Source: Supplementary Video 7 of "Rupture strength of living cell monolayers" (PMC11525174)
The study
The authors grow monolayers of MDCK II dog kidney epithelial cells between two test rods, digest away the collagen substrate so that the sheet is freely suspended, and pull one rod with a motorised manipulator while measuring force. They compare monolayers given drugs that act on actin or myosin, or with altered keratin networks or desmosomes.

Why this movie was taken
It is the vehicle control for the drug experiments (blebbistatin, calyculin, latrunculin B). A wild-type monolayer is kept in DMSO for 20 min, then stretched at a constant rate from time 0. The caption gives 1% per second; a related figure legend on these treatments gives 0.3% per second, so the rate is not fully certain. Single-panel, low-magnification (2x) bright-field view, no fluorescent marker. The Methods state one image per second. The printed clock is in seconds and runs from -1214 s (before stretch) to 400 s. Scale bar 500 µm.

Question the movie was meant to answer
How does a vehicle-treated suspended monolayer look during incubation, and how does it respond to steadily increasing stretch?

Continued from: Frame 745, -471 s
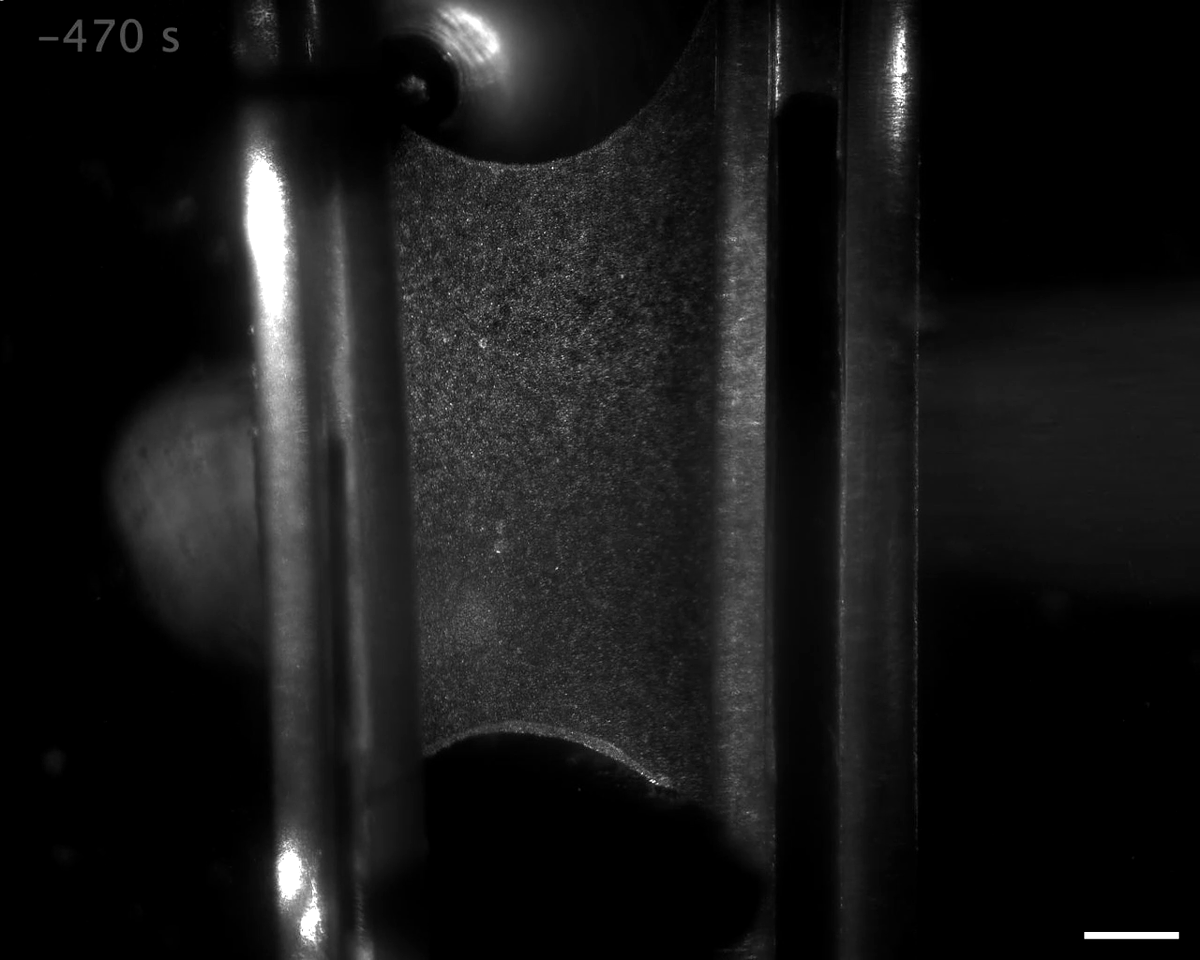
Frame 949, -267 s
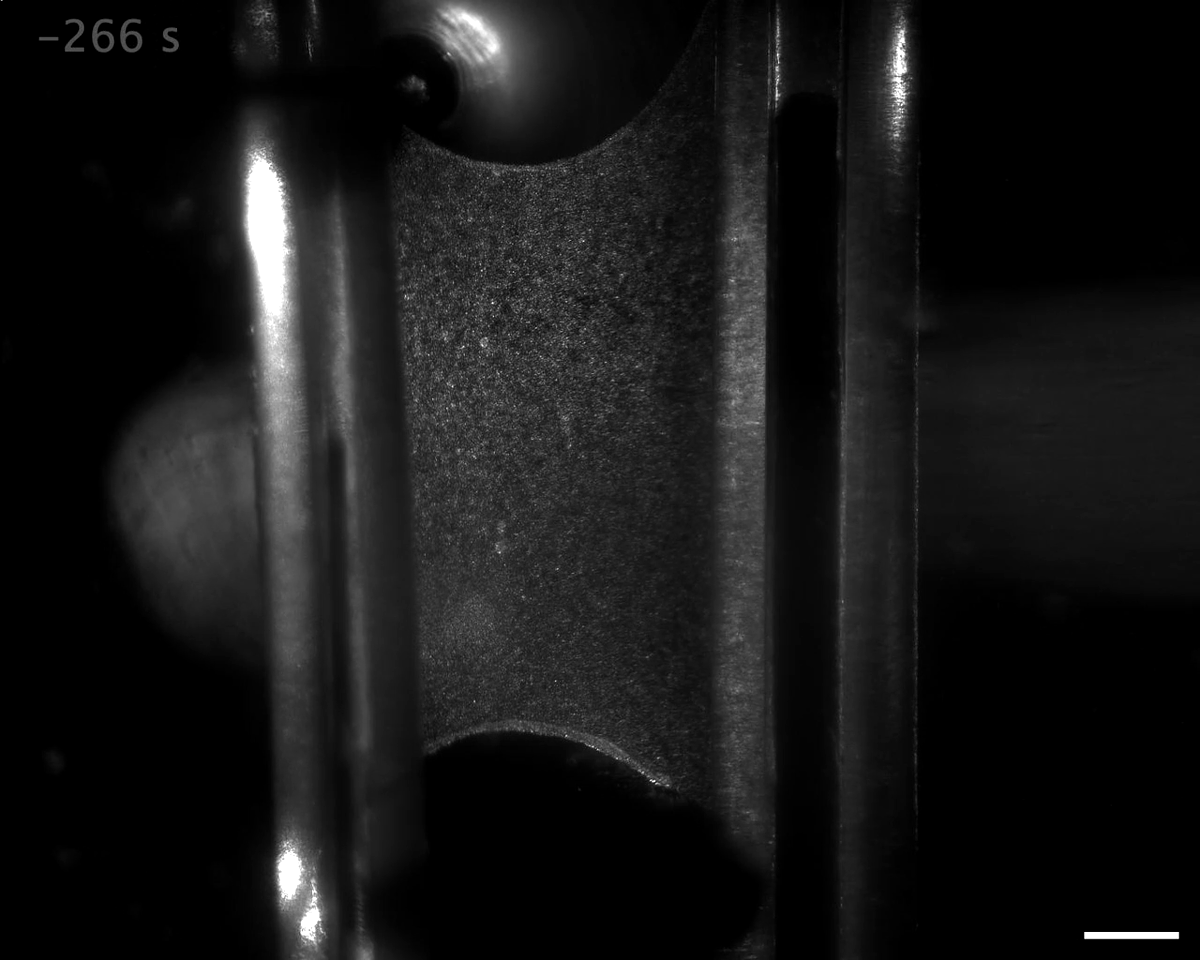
The monolayer stays cohesive and keeps contracting at the same slow pace, by roughly another 0.6% along the rod axis over 200 s, now almost 16 minutes into DMSO. The free margin that had crept inward advances about 6 µm more, and no gap opens between cells.

The ring-like mark drifts about 6 µm with the cells around it but neither grows nor leaves a hole, and its rim ends slightly less distinct than it began. That weakens the idea that cells there were being pushed out of the layer: in other epithelia, neighbours typically squeeze out a dying cell within tens of minutes, so a slow event is not excluded, but attached debris now seems likelier. A faint patch near the middle of the sheet becomes noticeable only at the end, too briefly to tell a change in the cells from material drifting past or a focus shift.

This creep is some hundreds of times slower than the planned stretch, so it would contribute very little to any change seen once the rod moves.

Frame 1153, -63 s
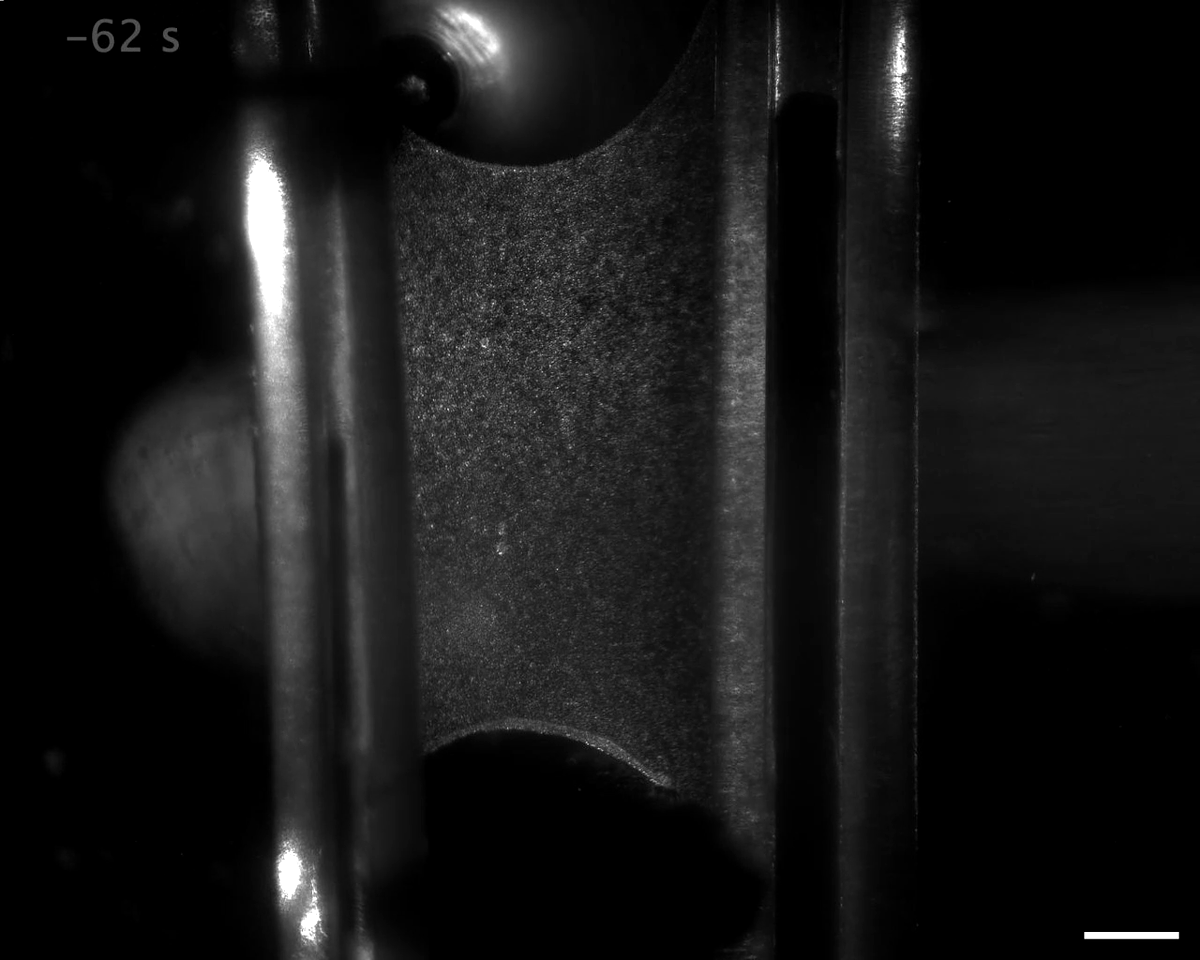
The monolayer reaches the last minute before stretch still contracting slowly after about 19 minutes in DMSO. Over this interval the mid-sheet shortens by about another 0.7% along the rod axis, and both margins move inward by roughly 5 to 10 µm. The cells stay joined to each other and to both rods, and no gap opens.

The faint patch near the middle of the sheet varies in clarity without spreading, which argues against material drifting past and gives no sign of a growing defect. The ring-like mark moves only with the surrounding cells, its rim fading and sharpening with the grain, so neither shows cells leaving the layer.

This sets the starting state for the test. At this length actomyosin probably holds most of the tension, while the keratin network is probably little loaded, since in other work it is recruited only at large strain. The picture cannot show that division of load, but the cells enter the stretch as a continuous, mildly contracting sheet with no visible tear from which a fracture could start.

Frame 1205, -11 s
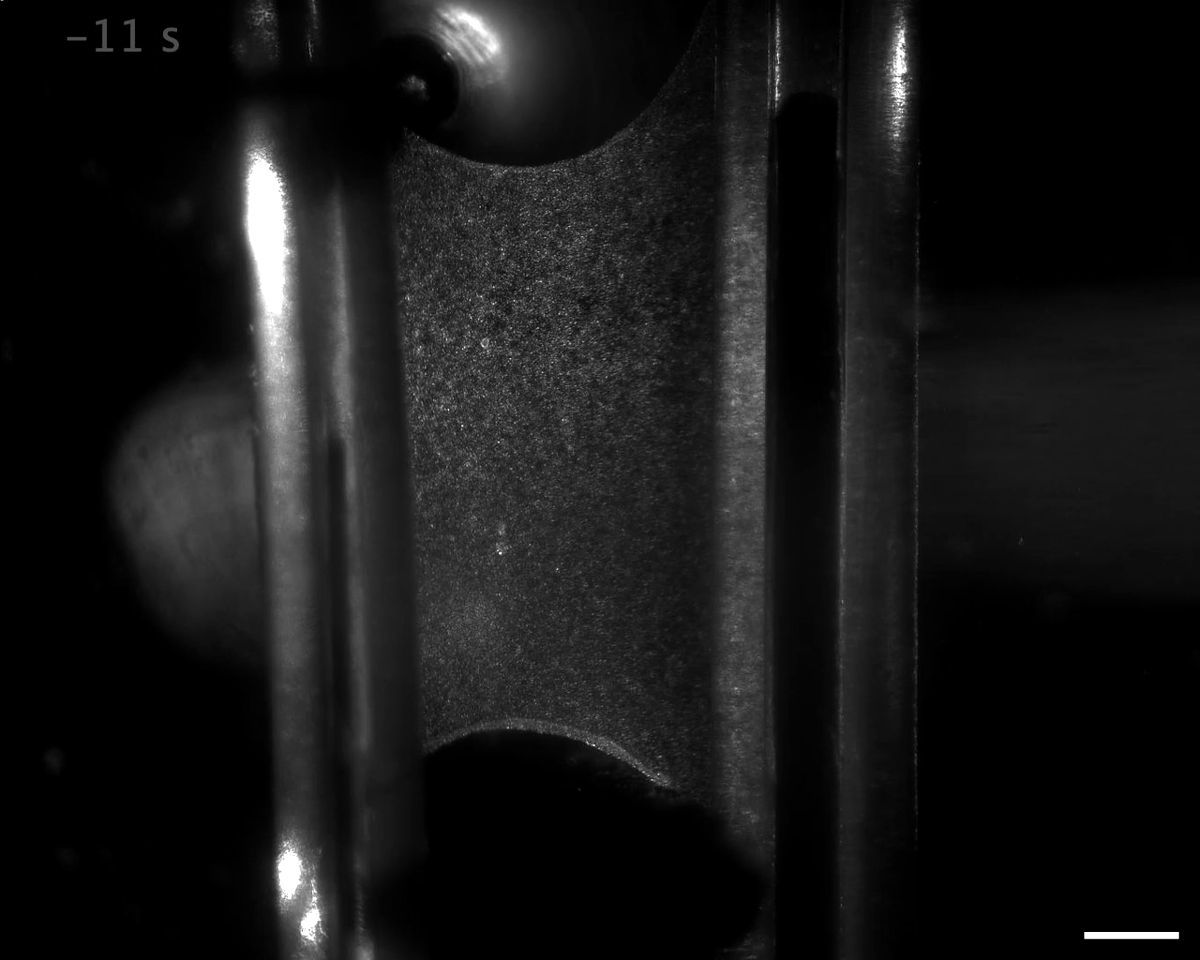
The monolayer does not visibly change over these 50 seconds: its span, both inward-bowed margins and the bright marks hold, and no gap opens, so the cells are still at their resting length with 11 s to go. The ring-like mark's rim sharpens a little, but within its earlier flicker and without moving, so it gives no new evidence of cells leaving the layer.

What comes next is a contest of rates. For a 1.6 mm span, the two quoted stretch rates would lengthen the sheet by about 5 or 16 µm per second. Other work puts actomyosin stress relaxation in these sheets at roughly a minute or less, so at either rate the cells could probably dissipate part of the load by remodelling their cortex, more so at the slower one. What remains must pass through the junctions and, at large strain, probably keratin.

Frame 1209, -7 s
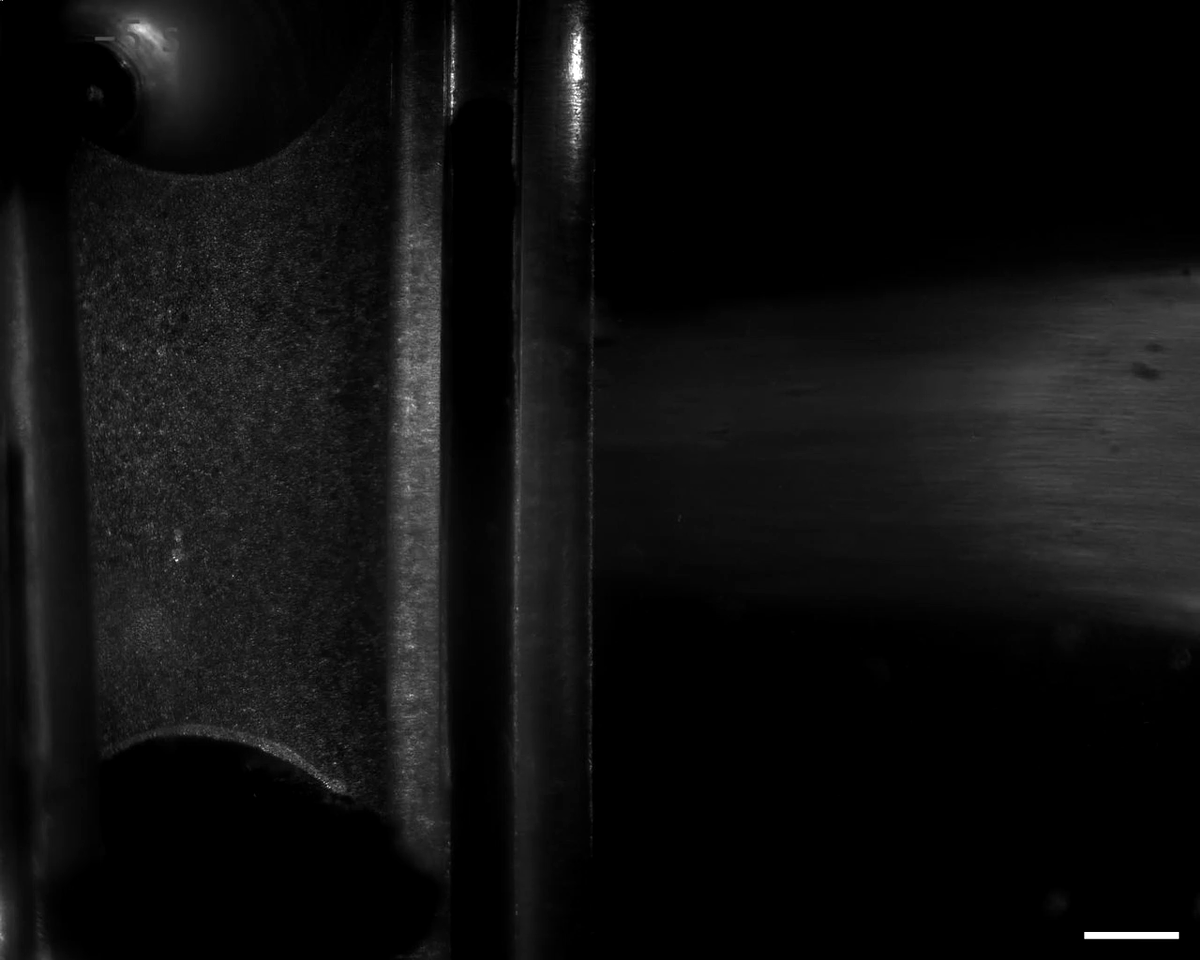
The monolayer is still at its resting length a few seconds before stretch. The whole assembly has jumped about 1.7 mm across the field in one step, but the span between the rods stays near 1.6 mm. The ring-like mark, the bright clusters, both free margins and both rods all shift by the same amount, so this is a repositioning of the view, probably to leave room for the moving rod, and not strain on the cells.

The cells come through the move with no visible tear, detachment or change in the inward bow of the margins. Moving the stage or rods may have jolted the sheet briefly, but any such load was too small or too short to deform it lastingly. The dimmer and slightly streaked grain probably reflects the new position under the lamp; with the span unchanged, it is not evidence that cells have elongated. Strain should therefore be judged from the distance between rods and the spacing of marks within the sheet.

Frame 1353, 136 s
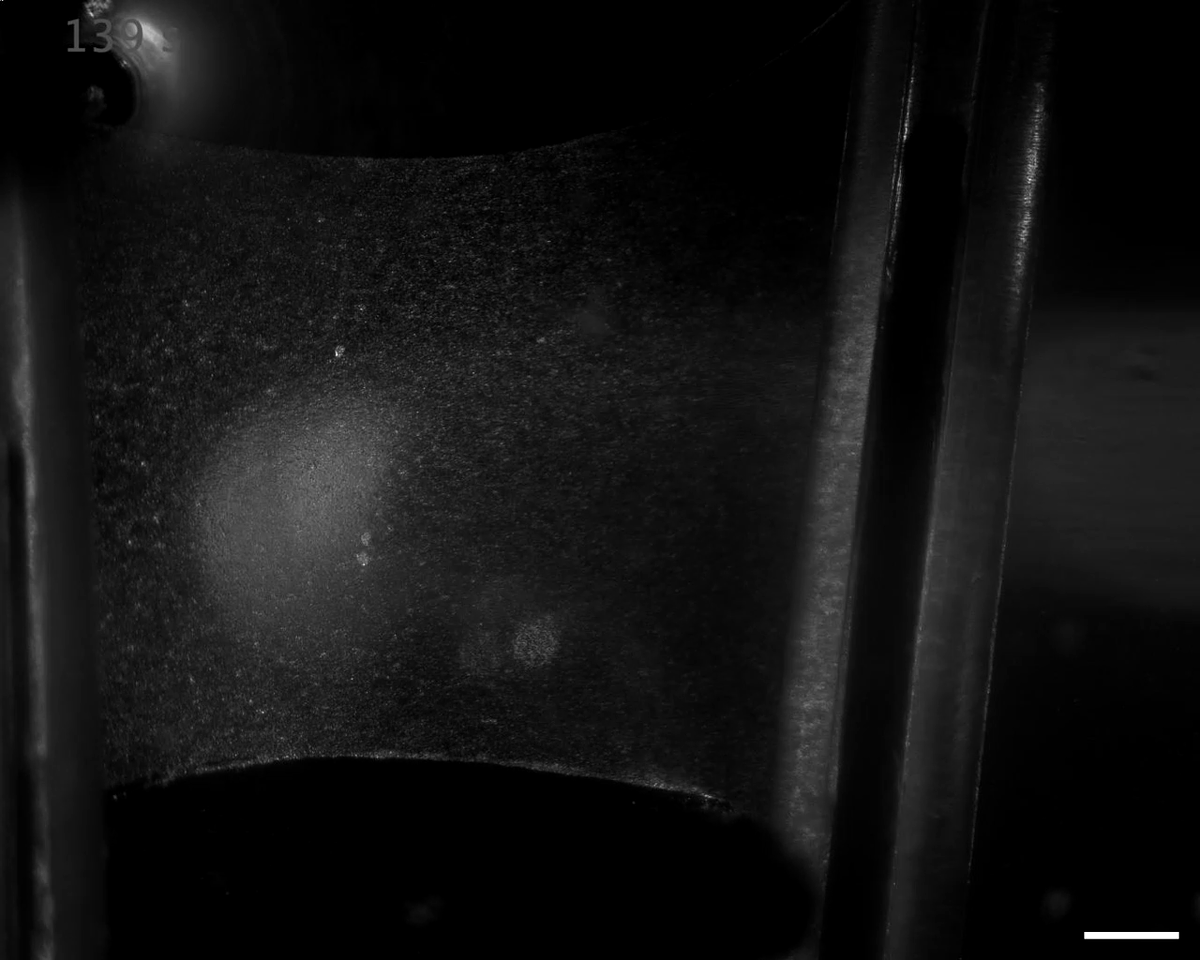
The cells are bearing a very large stretch without visibly separating. The monolayer lengthens steadily from about 1.6 to 3.8 mm, roughly 130% by 139 s on the clock, which supports the caption's 1% per second. The moving rod tilts by about 6° as it goes, so the load includes some shear. Both free margins flatten, yet no hole or rod detachment is resolved.

Cells in the interior share the stretch evenly, but they get less of it than the rods impose: neighbouring marks separate about twofold while the span grows about 2.4-fold. The difference appears beside the rods, especially the fixed one, where cells are stretching more or sheet is emerging from the rod. Marks hardly approach one another across the pull, so interior cells probably double in area and, if volume is conserved, thin by about as much, drawing on folded surface membrane and a remodelling cortex.

Keratin linked through desmosomes is probably now bearing much of the load, as in other work at large strain. The broad glow and round spot outpace neighbouring marks, so they are probably optical and not tissue changes.

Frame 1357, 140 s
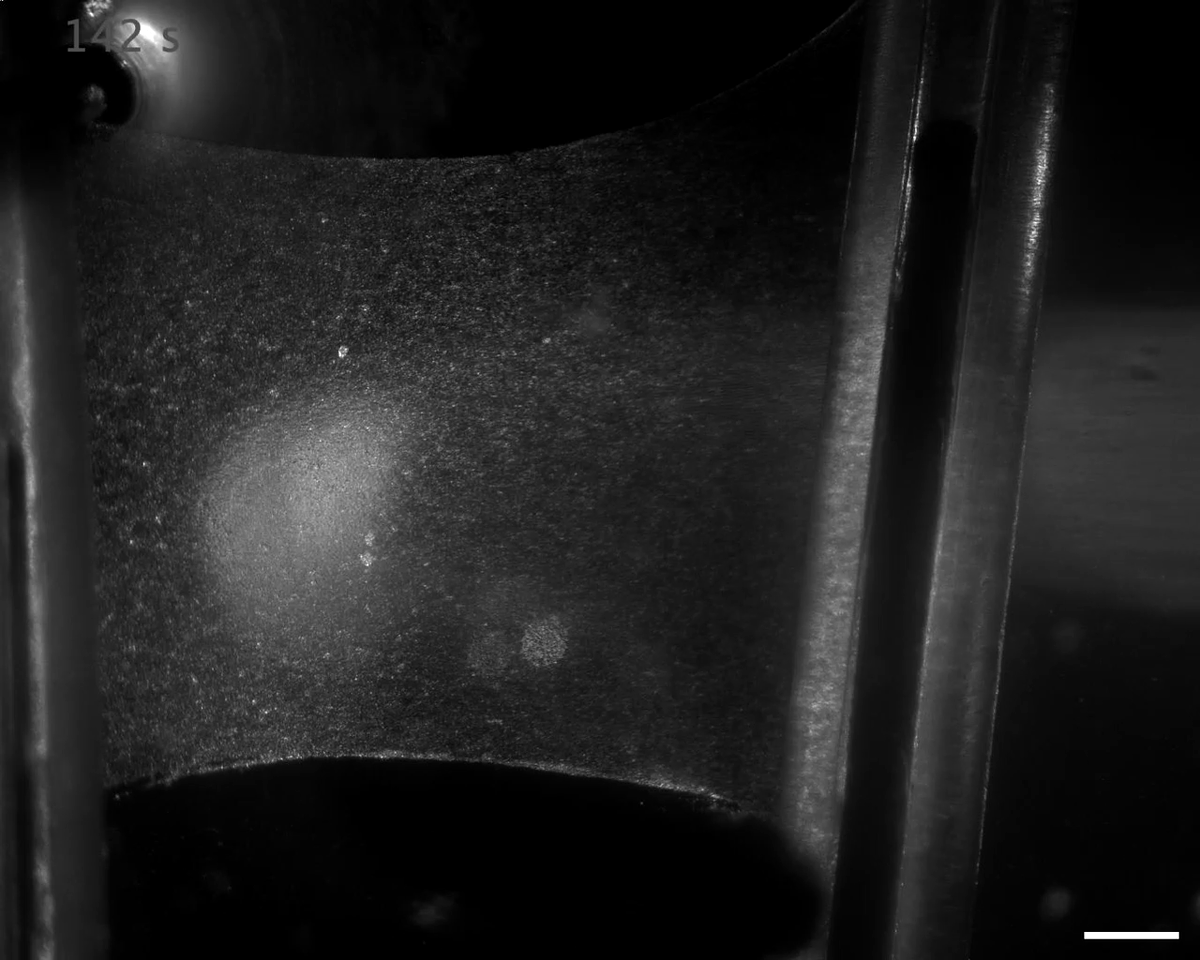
The monolayer keeps lengthening without visibly separating. The moving rod gains roughly 50 µm in about 3 s on the clock, close to 1% of resting length per second, yet no gap opens, neither rod connection slips, and the waist between the free margins does not measurably narrow.

The cells appear to share this added stretch fairly evenly. Bright clusters about a third of the way from the fixed rod advance about 20 µm, and marks just past halfway about 30 to 35 µm, roughly as uniform extension predicts. The uneven stretch suggested earlier is therefore not obvious in this short step. Even sharing would fit a strain-stiffening network, probably keratin joined through desmosomes: any region stretched more stiffens and passes further extension to its neighbours, so weak spots are slow to run away.

The round spot keeps pace with the rod, supporting an optical origin, and the overall brightening also affects the rods, so neither reports a change in the cells.

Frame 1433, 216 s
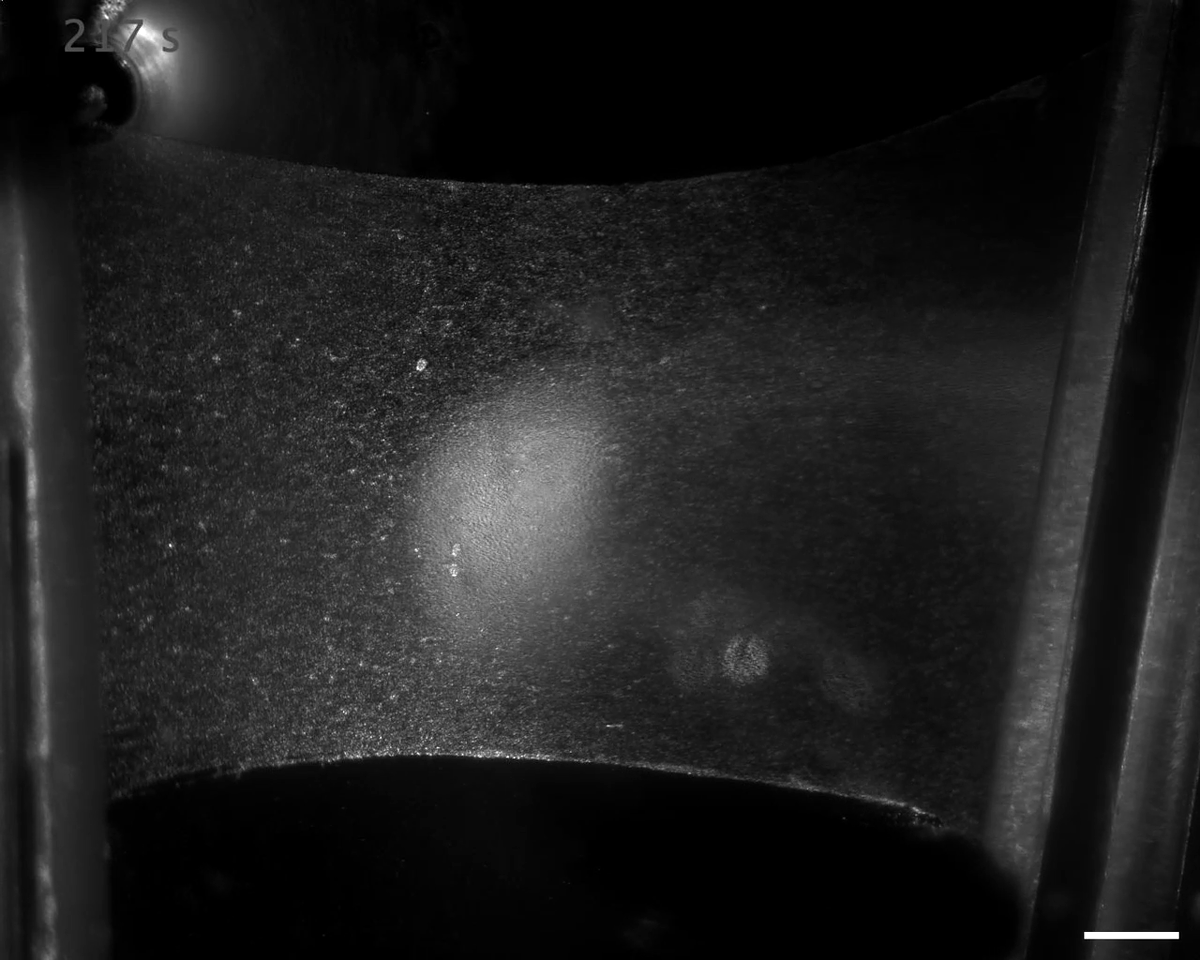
The cells still carry the stretch as one continuous sheet, now at roughly three times resting length, but the sheet begins to lose its grip at one corner. Between 142 and 217 s on the clock the span grows about 30%, from about 3.9 to 5.0 mm, still near 1% of resting length per second, and no hole is resolved.

On one free margin near the moving rod, a frayed strand appears from about 185 s. Between 202 and 205 s the strand's end springs free and the margin's contact slips about 0.1 mm along the rod, then slides on more slowly. Edge cells lack neighbours on one side, so peeling from the rod there is plausible. The ragged patch on the opposite margin simply travels with the sheet.

Interior cells lengthen by only about 20%, very evenly from one end to the other. About 0.5 mm of the 1.2 mm added comes from short zones beside the two rods, the larger share at the moving one, so cells there are stretched much more or sheet is peeling off the rods. The waist narrows about 5%, so interior cells gain perhaps 15% in area and probably thin further. Desmosome-linked keratin could be holding shape, but force is not shown.

